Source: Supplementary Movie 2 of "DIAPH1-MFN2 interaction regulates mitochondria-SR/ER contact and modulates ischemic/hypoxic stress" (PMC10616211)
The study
The authors study contacts between mitochondria and the sarco/endoplasmic reticulum, and the role of the formin DIAPH1 in them, under normal conditions and under hypoxia/reoxygenation or ischemia. A main cell model is cardiomyocytes differentiated in culture from human induced pluripotent stem cells (HiPSCs), used with or without gene silencing.

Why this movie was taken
It is part of the basic check of the differentiated cells before the experiments. Live cells at day 36 of differentiation, one field, 20x objective, Olympus CK-2 phase contrast microscope. No fluorescent marker is described; contrast comes from the cells themselves, and the colour tint reports nothing. A companion movie shows cells at day 24 with a 10x objective. Not stated: whether these cells carry control or DIAPH1 shRNA, which HiPSC source was used, any treatment, frame rate and real duration. There are 406 frames; no clock, scale bar or labels are visible in the frames seen.

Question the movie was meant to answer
What behaviour do the differentiated cells show in culture, and how does it compare across the field and over time?

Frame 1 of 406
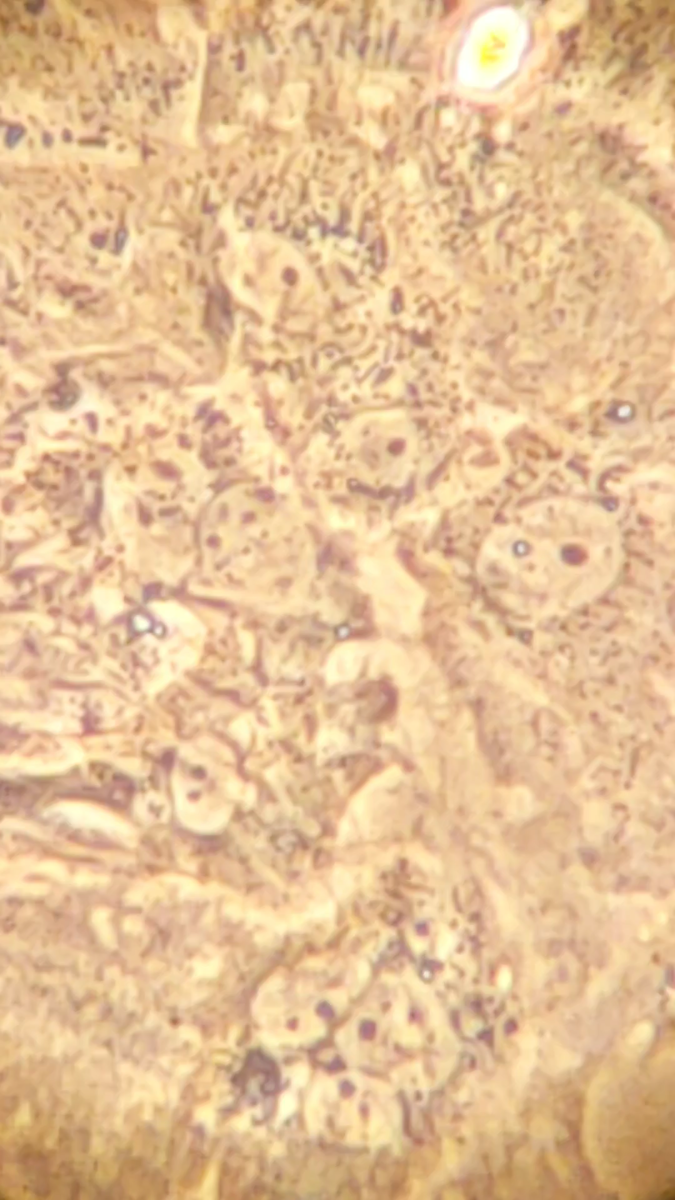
These day-36 cardiomyocytes form a crowded, spread sheet in which each cell must couple electrical excitation, calcium release and force. In hiPSC-derived cardiomyocytes generally, spontaneous depolarisation opens L-type calcium channels, the entering calcium triggers ryanodine receptors on the sarcoplasmic reticulum, and calcium-bound troponin lets myosin pull on actin. SERCA and the sodium-calcium exchanger then clear the calcium and the cell relaxes, while gap junctions pass the impulse to neighbours. Mitochondria close to the reticulum take up some of that calcium and match ATP supply to the work; these contacts are where the study places DIAPH1. The movie can test only the output: whether cells contract, how regularly, and whether they do so together.

The cells look attached and largely intact. Large, pale, smooth-edged nuclei hold dense nucleoli, suggesting active ribosome production, and three nuclei lie together in one cluster, from either a multinucleated cell or tightly packed neighbours. Dense granules and short rods crowd the cytoplasm around many nuclei; they are probably mitochondria, perhaps with lysosomes or lipid droplets, though phase contrast cannot identify them. Sarcomere striations are not resolved, and elongated cells among the broad ones may be non-myocytes. One still frame cannot show beating or its phase.

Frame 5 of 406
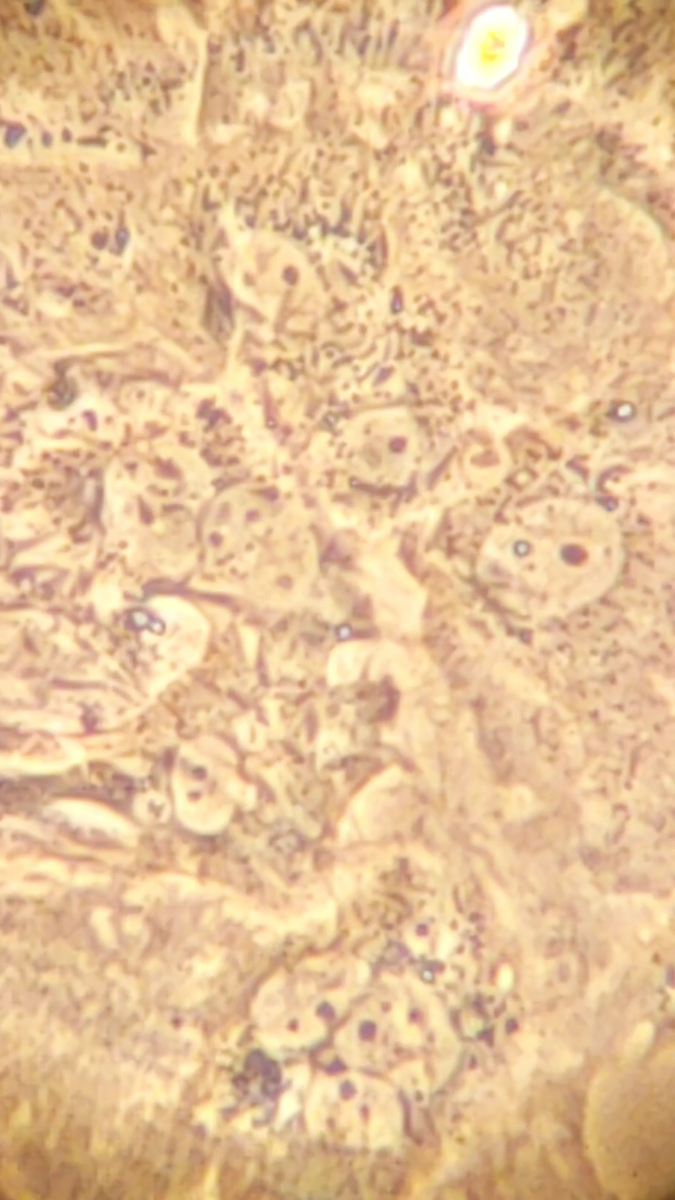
A contraction sweeps through the cells around the multi-nucleolated nucleus and is almost complete by frame 5. That nucleus and the two refractile granules in the neighbouring pale cell each shift by about 3-4% of the nucleus's width, and the dark border between them travels too, so the patch moves largely as a unit. The pale cell is pulled out into a smooth curve. Its granules dim as they move, which suggests that its thickness or height is changing as well.

The pull reaches beyond this patch: the nucleus above it shifts slightly the same way, while the three-nucleus cluster moves a little in the opposite direction and the large nucleus across the field stays put. Such opposed directions cannot come from the whole field shifting. Active myosin shortening is the likely source, but which cells generate it and which are dragged is not visible. No return has occurred yet, so rhythm remains untested.

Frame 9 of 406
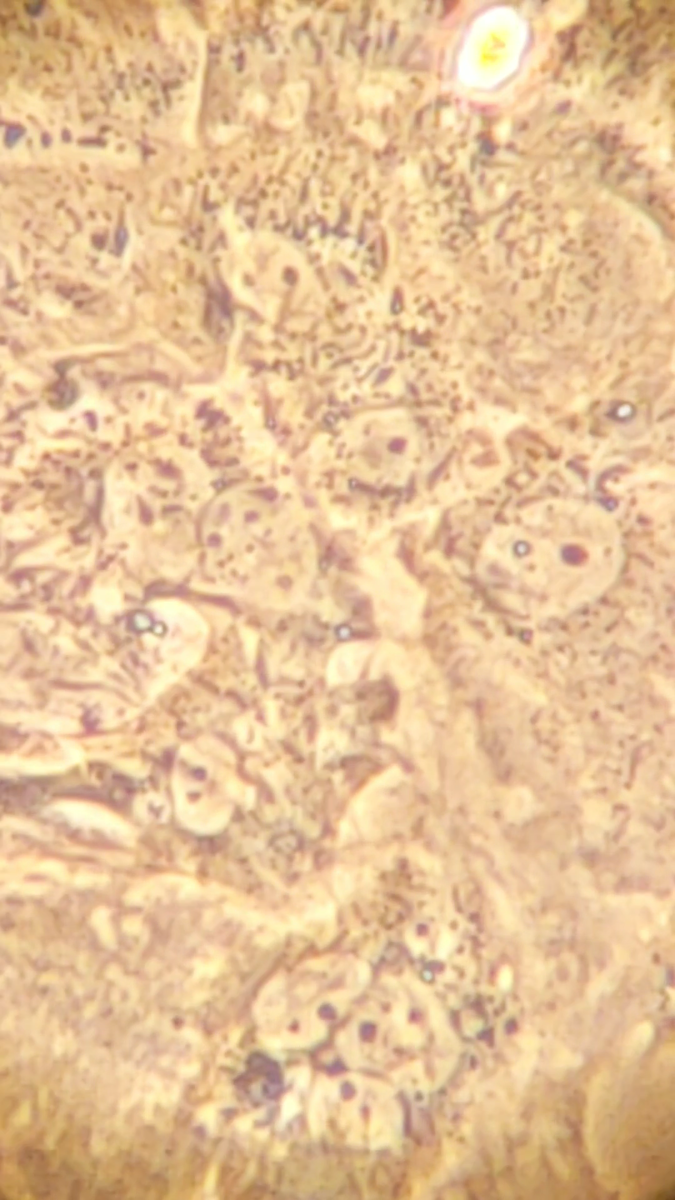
The contraction peaks and the cells begin to relax. The patch around the multi-nucleolated nucleus reaches its furthest point at frames 6 to 7 and by frame 9 has travelled about a third of the way back. The pale cell keeps most of its smooth outline because it is still well short of rest, and its granules are already sliding back.

The return probably reflects cytosolic calcium falling as SERCA and the sodium-calcium exchanger clear it, so that troponin-tropomyosin again blocks myosin binding, with elastic recoil of stretched neighbours helping; the movie reports only the motion. The three-nucleus cluster is out of step: it continues outward after the patch has turned round. A delay of that kind could come from later excitation of those cells or from slow passive transmission of the pull. The large nucleus across the field still barely moves.

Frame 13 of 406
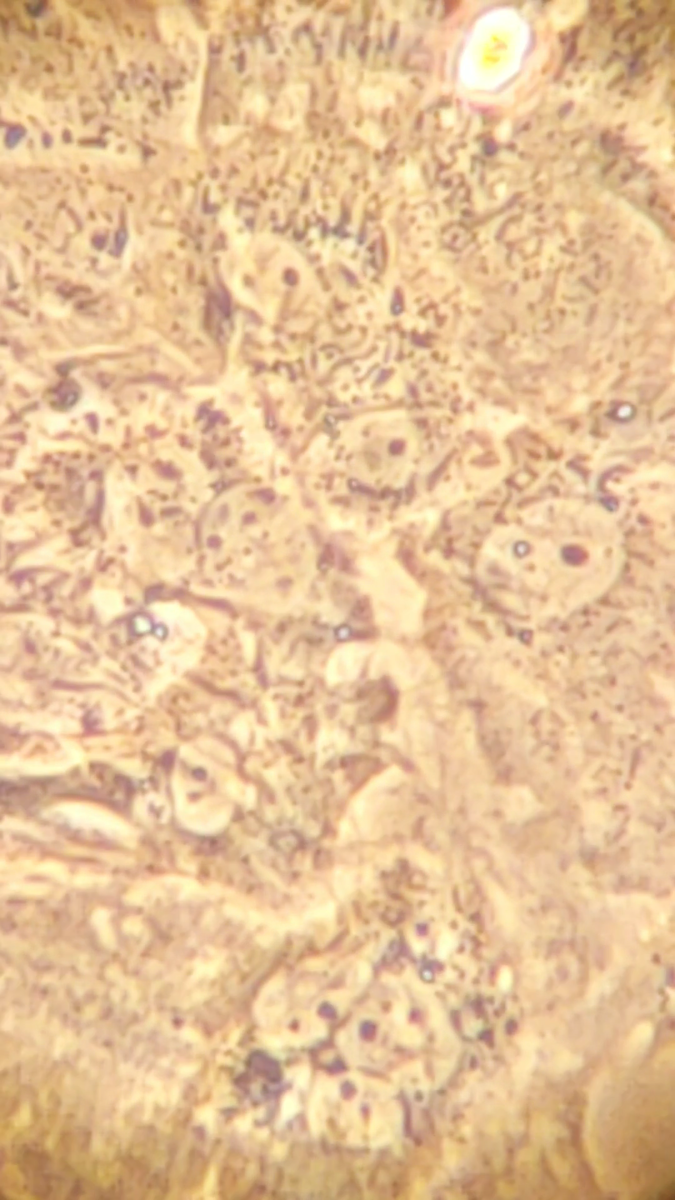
The cells are relaxing, and by frame 13 the patch is about 90% of the way back to rest. The multi-nucleolated nucleus and the pale cell's granules slide back together, the pale cell loses its smooth curve and turns angular, and the elongated cells next to it crease again. The angular, creased shape is therefore the slack state, and the smooth curve the loaded one.

Relaxation is gradual, spread over several frames, as expected if cross-bridges detach while calcium is being cleared and stretched neighbours recoil, though neither process is measured. The three-nucleus cluster has now turned round and is returning as well, later than the patch. Out and back along the same path makes this a real mechanical cycle, not a change of focus. One cycle does not yet show that it repeats.

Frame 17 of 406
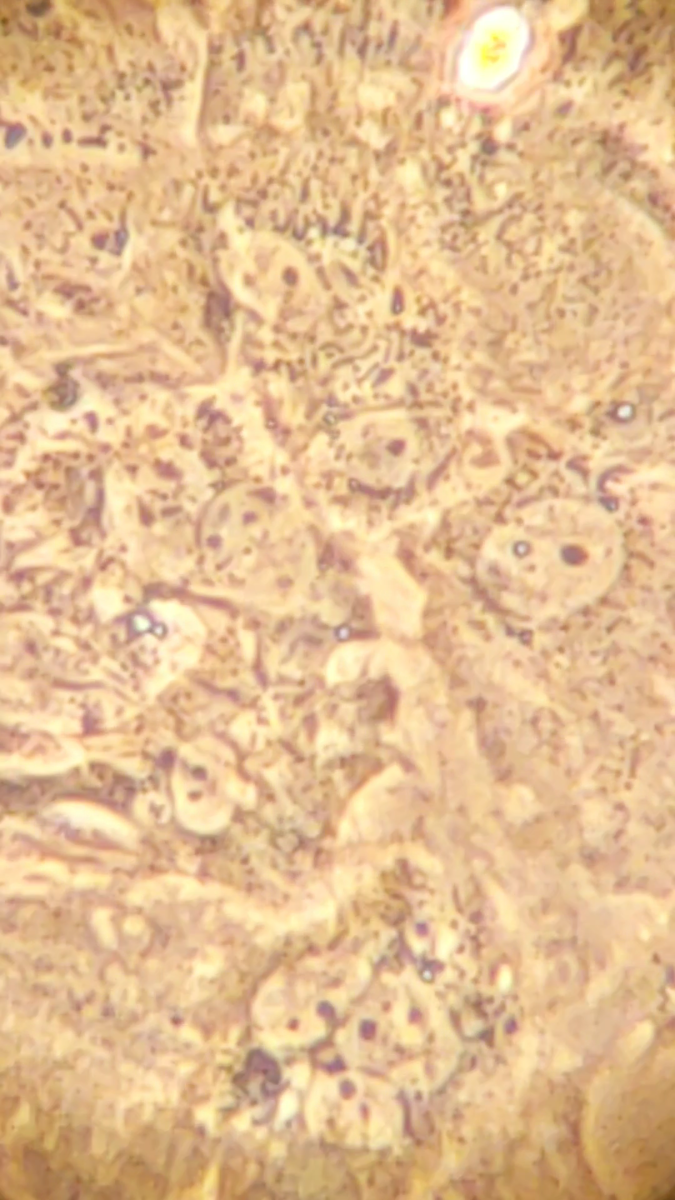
The cells finish relaxing, pause only briefly and start to contract again. The patch reaches its rest position at frames 15 to 16, and by frame 17 the granules and the multi-nucleolated nucleus have begun to move out once more, about a fifth of the way into the next contraction. The pale cell's outline is still angular, because it rounds up only later in the stroke. Edges sharpen abruptly between frames 14 and 17 from image compression, but the shift of the granules continues regardless of that.

A second contraction beginning so soon after the first points to spontaneous firing, with little time spent fully slack. The three-nucleus cluster is still settling back as the patch sets off, so it keeps its delay. The large nucleus across the field stays nearly still, probably because it is tethered or passive.

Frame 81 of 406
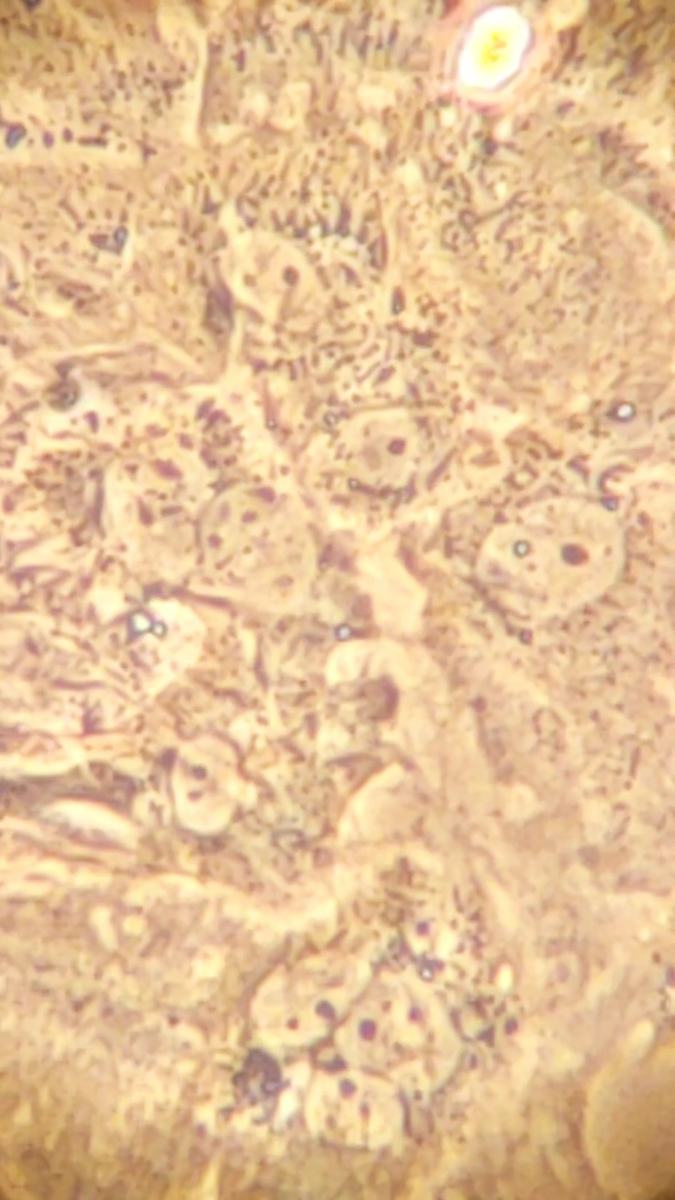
The sheet beats spontaneously and regularly: four full contractions peak near frames 22, 38, 54 and 70, about 16 frames apart, and a fifth is just starting at frame 81. In the last full cycle the pale cell becomes a smooth curve between frames 67 and 69 while its granules and the multi-nucleolated nucleus shift together; it is angular again by frame 75, and the patch is slack near frame 78.

The outward stroke is a little quicker than the return, which suits rapid calcium release followed by slower removal by SERCA and sodium-calcium exchange, although calcium is not seen. The three-nucleus cluster moves at the same rhythm with roughly 40% of the patch's displacement, in another direction and one to three frames late. The large nucleus across the field barely moves. Shared rhythm could reflect electrical coupling, passive pulling, or both.

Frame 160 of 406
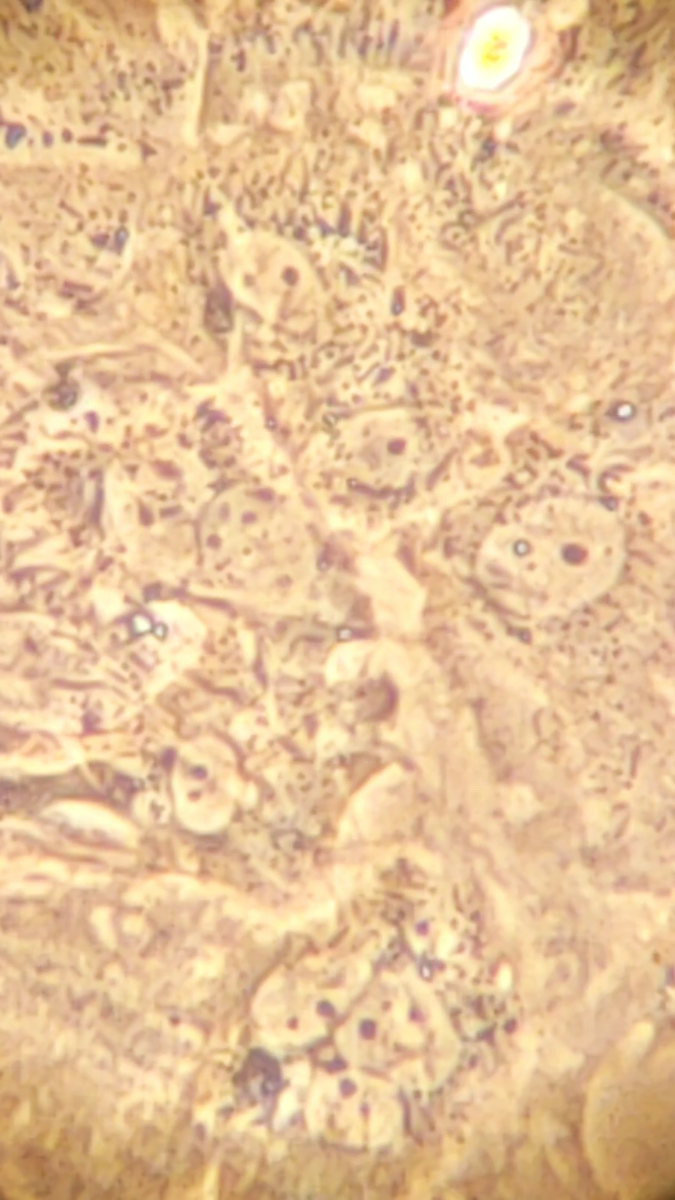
The cells keep a steady beat, with five contractions peaking near frames 86, 102, 118, 134 and 150, and they are slack at frame 160. Intervals all lie within a fraction of a frame of 16, as one stable pacemaking source would give. In the last cycle the pale cell swells into the smooth curve between frames 144 and 148, stays rounded to about 152 and is angular by 156 to 158.

Because the pale cell widens as the patch beside it moves away, it is probably a compliant region stretched by myocytes pulling nearby. The multi-nucleolated nucleus rides with the moving patch, and the three-nucleus cluster answers each beat with a smaller, later shift; the large nucleus across the field hardly moves. Sustained beating implies that calcium recycling and ATP supply are keeping up, though neither is measured.

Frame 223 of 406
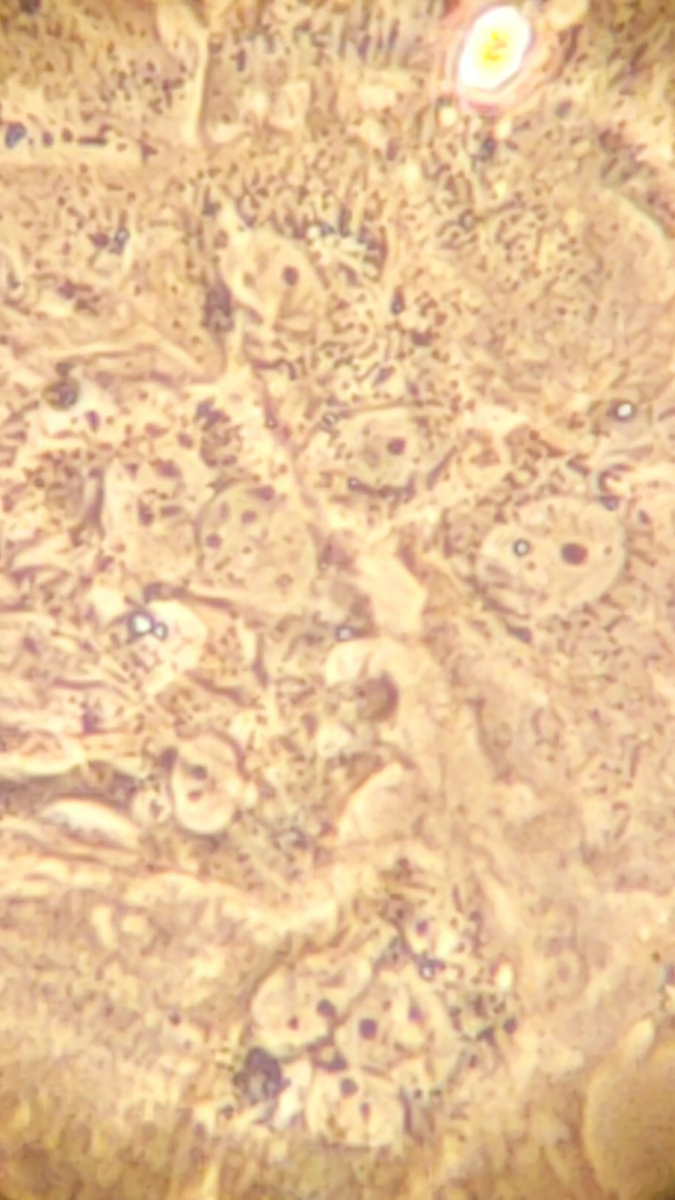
The cells beat four more times, peaking near frames 166, 182, 198 and 214, and are slack again at frame 223. In the last cycle the pale cell starts angular, widens into the smooth curve between frames 209 and 211, stays rounded to about frame 217 and is angular by 219 to 221. Across beats the patch takes about seven frames to move out and nine to come back, so the asymmetry is mild and only weak evidence about calcium release and reuptake.

The 16-frame spacing is unbroken since the start, with no dropped or extra beat, as a stable pacemaking rhythm would give. Displacement stays similar from beat to beat, arguing against fatigue or loss of attachment. The three-nucleus cluster follows at the same pace with a smaller, delayed shift, while the large nucleus across the field barely moves; it may be non-contractile, tethered or weakly coupled.

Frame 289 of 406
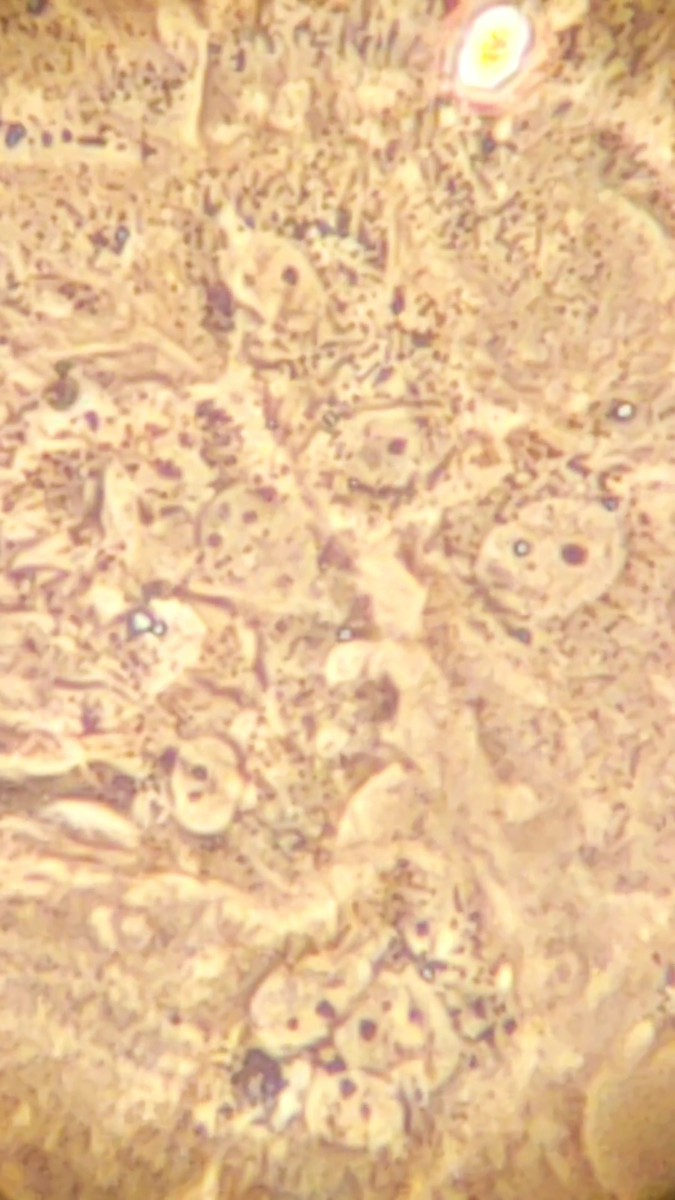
The sheet beats on without a pause, with contractions peaking near frames 230, 246, 262 and 278, so the contractile cells are probably driven by a stable pacemaker, their own or a neighbour's. The pale cell is angular at frame 273, curved by 277 and angular again by 285. The patch is slack near frame 287, and by frame 289 it is already about a third of the way into the next contraction, though the pale cell's outline has not yet rounded.

The cells are in motion for most of each cycle and stay close to rest for only about five of 16 frames, a short interval in which calcium is probably returned to the reticulum or extruded. They still reach the same slack position each time, so no lasting shortening suggests impaired relaxation. The three-nucleus cluster shares the rhythm with its usual delay; the large nucleus across the field stays nearly still.

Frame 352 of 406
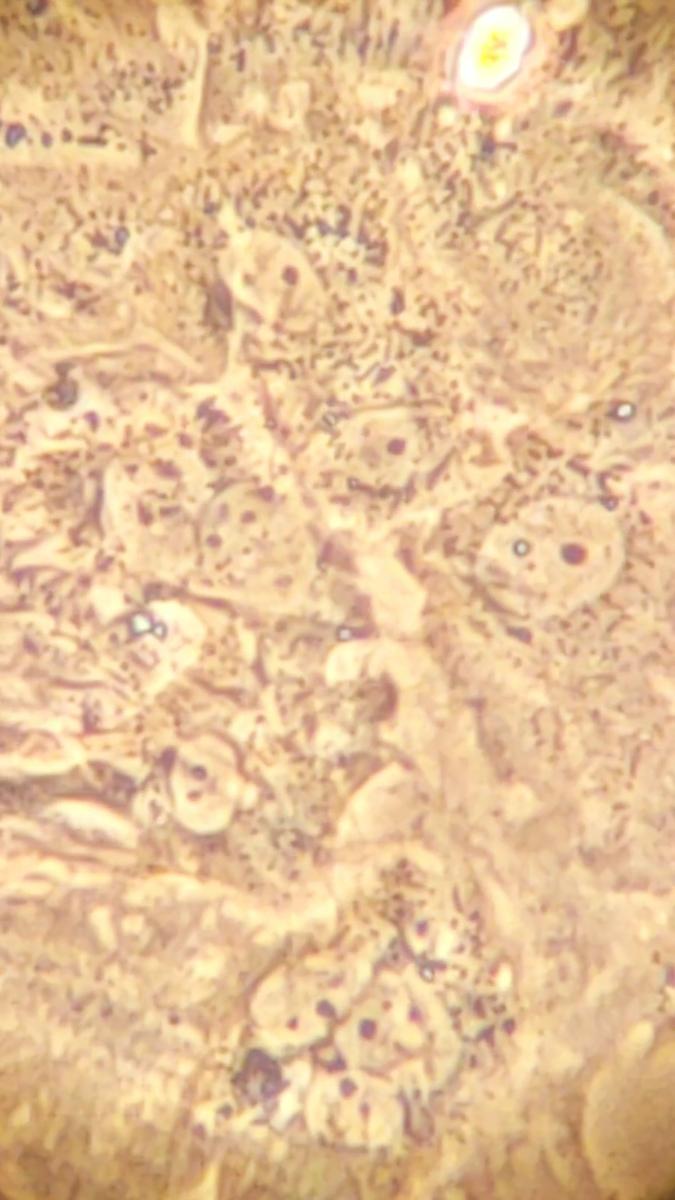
The sheet beats at an unchanged pace, with contractions peaking near frames 293, 310, 326 and 342, which suggests that the pacemaking cells, wherever they lie, remain stable. The pale cell begins to widen around frame 338, is smoothly curved from 340 to 344, loses that curve around 346 and is angular from 348 to 352, when the patch is slack.

In hiPSC-derived cardiomyocytes generally, weak inward-rectifier potassium current leaves the membrane depolarised and prone to fire spontaneously (PMC6990378), and funny current is present in those with pacemaker activity (PMC8245366); such automaticity probably drives this rhythm.

The cells return to the same slack position with no rounding or detachment, so relaxation remains mechanically complete. Motion is greatest around the multi-nucleolated nucleus and pale cell, smaller and later in the three-nucleus cluster, and close to nil at the large nucleus across the field. Shared timing fits coupling, but passive pulling could produce it too.

